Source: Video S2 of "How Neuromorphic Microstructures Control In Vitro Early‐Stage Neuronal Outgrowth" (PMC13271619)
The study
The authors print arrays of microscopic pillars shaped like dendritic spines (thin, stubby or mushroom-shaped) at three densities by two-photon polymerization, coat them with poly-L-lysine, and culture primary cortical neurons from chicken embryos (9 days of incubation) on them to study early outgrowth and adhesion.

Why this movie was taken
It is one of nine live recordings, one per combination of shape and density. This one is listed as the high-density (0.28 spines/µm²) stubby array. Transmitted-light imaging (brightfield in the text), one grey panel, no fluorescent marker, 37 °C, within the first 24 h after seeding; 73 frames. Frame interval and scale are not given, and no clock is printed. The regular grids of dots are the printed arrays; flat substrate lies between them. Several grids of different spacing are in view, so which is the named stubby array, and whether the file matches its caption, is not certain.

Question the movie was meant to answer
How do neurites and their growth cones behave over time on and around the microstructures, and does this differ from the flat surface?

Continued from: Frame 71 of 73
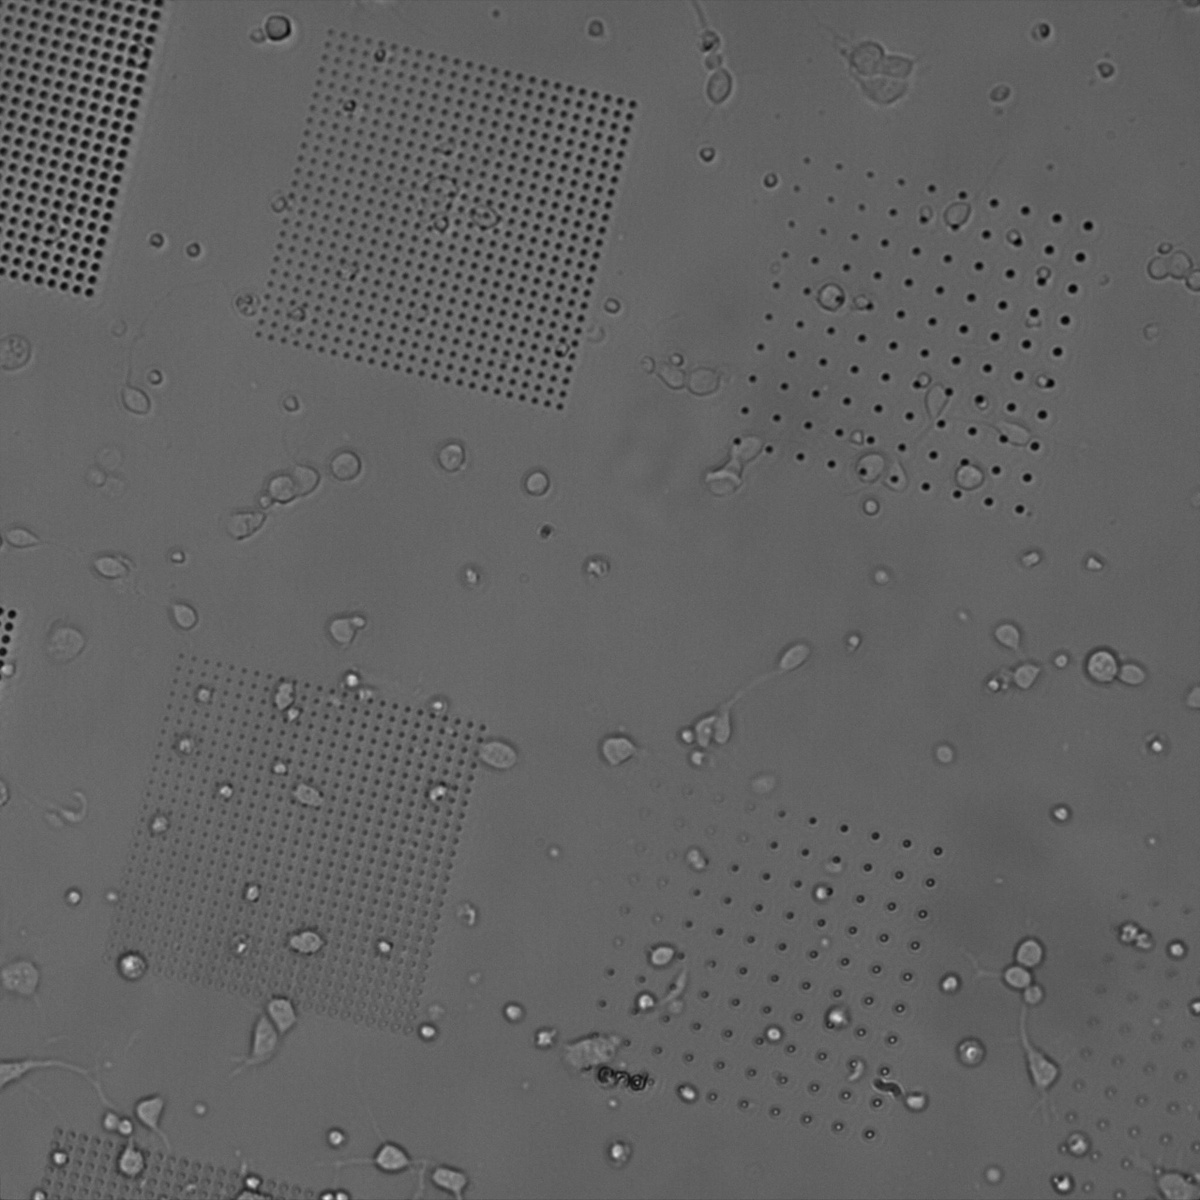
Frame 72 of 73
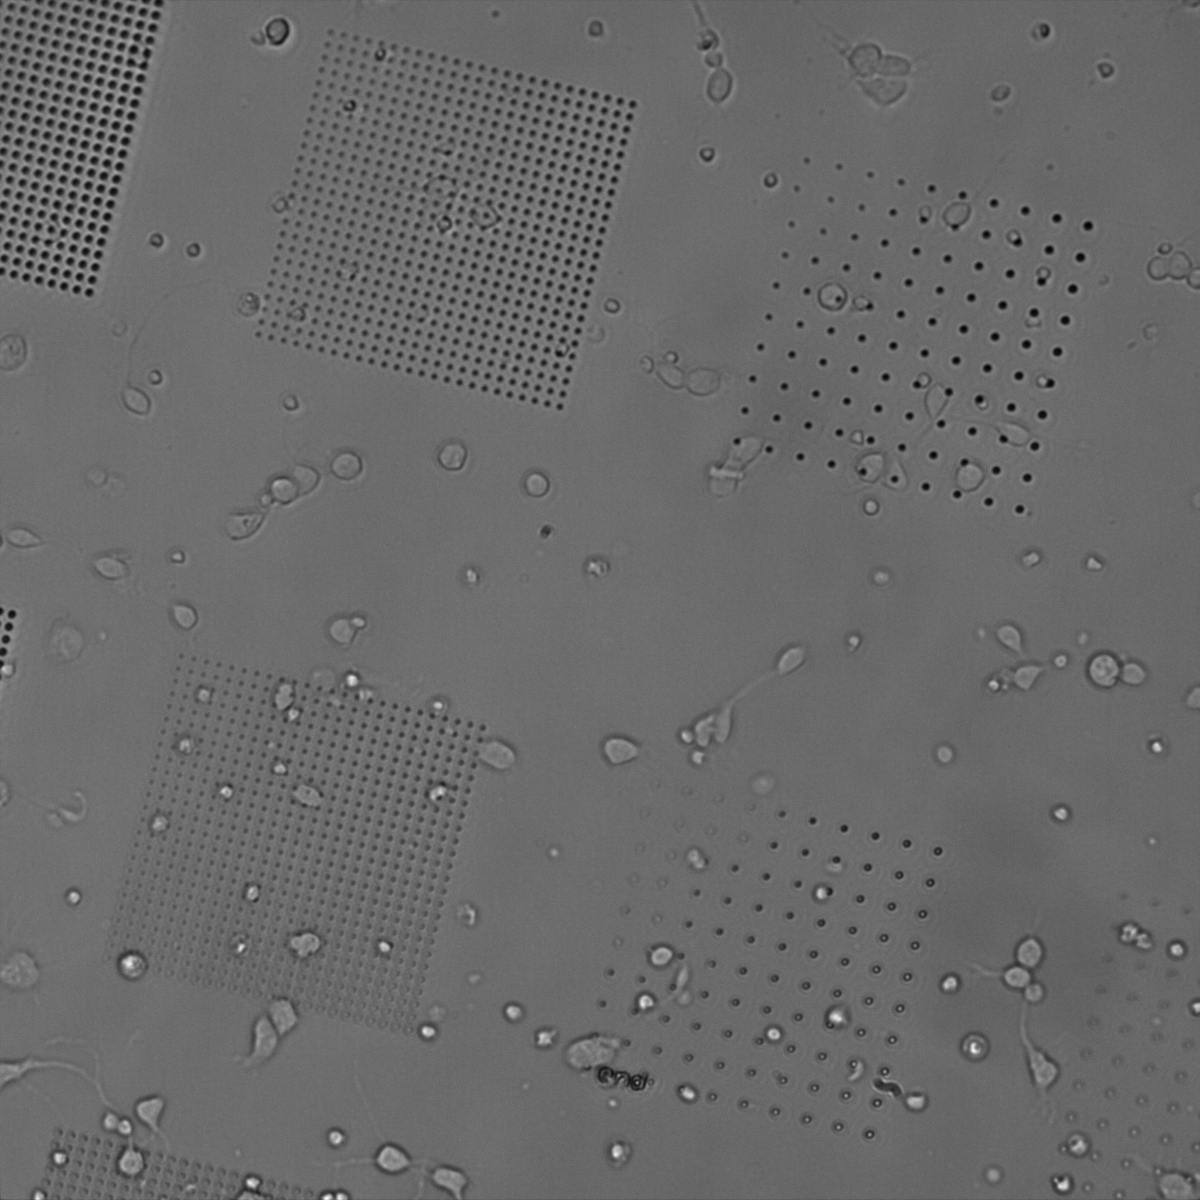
The neurons still anchor their long shafts better than their tips. Left of the upper dense array, the kinked neurite is a smooth arc again with its far stretch visible. That amends my slipping interpretation: the slack was brief, and the shaft probably regained tension between attachments that held, though fluid drift could have bent it temporarily. At the lower edge, the flat-ground neuron's upward process stands out better along its established course, which is probably a focus change rather than growth.

Other tips change: the left-edge large cell's downward process is no longer clear, and the side process above the lower-right bridge has lost its upturned end. On the lower dense array, the oval soma becomes lobed, probably by cortical blebbing, while keeping its process between the pillars. In the upper dense array, the soma beside the touching pair looks more angular and still trails a fine process, suggesting edge adhesion along its axis. The right-edge soma tapers further toward the small body beside the lumpy cell. The flat-ground soma near the twins smooths into a teardrop. The top cluster stays spread with fine tips, and both thick bridges hold.

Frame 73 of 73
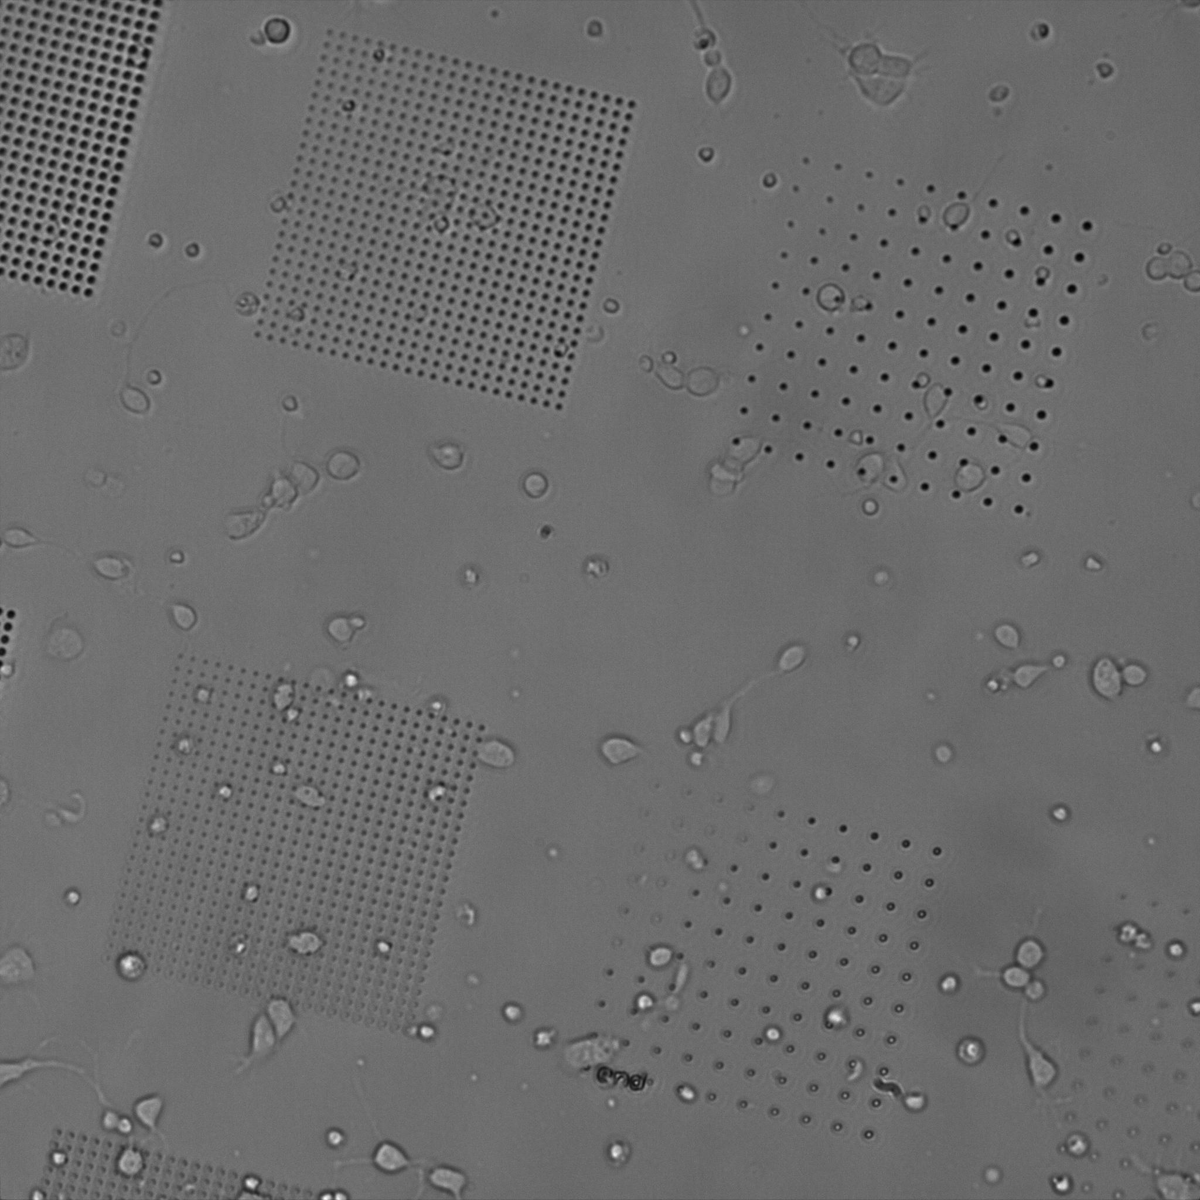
Neurons end the recording still breaking symmetry, and some are changing partners. Near the right edge, the soma that had been tapering is now a spindle pointing at the small body beside the lumpy cell, and its former link to the teardrop above is no longer visible. The lumpy cell elongates, so it can change its overall shape as well as bleb, while its own partner loses its tail and rounds up. On flat ground, the round soma below the upper dense array turns angular with opposite tips, repeating a shape it had lost before. The left-edge spindle cell's process to its oval neighbour is clearer near its base, along a course already present. In the pair above the lower-right bridge, the upper cell's faint upward process becomes clear, and the lower bridge soma shows a fine tip bent sideways, both fitting actin-driven exploration.

Both thick bridges hold, suggesting that anchored, tension-bearing shafts outlast single tips. On sparse pillars, three somata in the upper-right array are joined by neurites that run past pillars. On dense pillars, the upper array's cells carry branched processes about six pillar spacings long and the lower array's oval soma still holds its process, so relief at either spacing permits outgrowth; optical masking makes it look rarer than it is.

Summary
Freshly dissociated chick neurons grip poly-L-lysine and rebuild polarity. In cultured neurons, actin-driven growth cones pull against adhesions and microtubules consolidate the shaft behind; here only shape change is visible, without molecular labels. At frame 1 most somata were rounded, but one flat-ground pair was already bridged and a soma on dense pillars had a process. By frames 9–23 links formed by facing processes meeting (lower-right bridge), by a settling soma being caught on the twins' neurite, and by a newly landed cell sprouting within two or three frames. At frames 51–52 two processes near the lower left touched and became one thick neurite. Linked somata became teardrop-shaped, and the twins' bridge shortened and lengthened by 10–25%, consistent with tension. Both thick bridges lasted to frame 73, but the left-hand pair's bridge was stretched and broken by about frame 67. Short tips came and went, sometimes within one step, while the long curved neurite and the lower-edge neuron's upward process persisted throughout, despite focus changes that mimicked loss. Other cells collapsed, settled or detached, so the population stayed unsynchronized.

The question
This movie answers it partly. Neurites extend, retract, branch and form lasting links on flat ground, on sparse pillars (upper-right array, from frames 9 and 34) and on dense pillars. On the lower dense array an oval soma keeps a process between pillars from frame 1 to 73; in the upper one, cells carry branched processes about six pillar spacings long by the end; on the lowest, a soma linked to a flat-ground neuron is drawn into a teardrop at 53–56. The periodic pattern nearly hides these neurites, so the impression that dense relief suppresses outgrowth is not supported. Whether length, number or speed differ from flat ground cannot be judged from so few cells, and growth-cone contact with single pillars is not resolved. The dense grids are about six times denser than the sparse ones, and the medium-density stubby recording overlaps this field at its right side with the same cells, so the dense grids are probably the named high-density ones. Pillar shape is not resolved. At the stated density, somata would be only about 4 µm wide, so scale remains uncertain.

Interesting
First, a linked pair left of the lower dense array came about a tenth closer by frame 34, then separated by a third as the upper soma elongated toward another cell, and the bridge broke. Competing tension could select which links survive, or the bridge may simply have been poorly anchored. I am confident of the movement, less of the cause; laser cutting should produce recoil, and blebbistatin should relax it.

Second, small bodies travelled along shafts to a soma: one left the lower soma after frame 35 and jumped to the upper pair between 41 and 42, and another slid down the top soma's process at 67–70. They may be loosely held cells or fragments moved by shaft contraction or surface flow. The movement is clear, the mechanism is not; membrane and nuclear labels with faster imaging would separate these.

Third, somata met the dense pillars from outside and stayed: the large soma at the lower dense array's corner moved over the edge pillars from frame 67. Hippocampal neurons at pillar borders sprout preferentially toward pillars and grow longer neurites there (PMC3681759), so attraction to relief is plausible, but one cell proves nothing. Counting border cells with a membrane label, which would also defeat the optical masking, would test it.

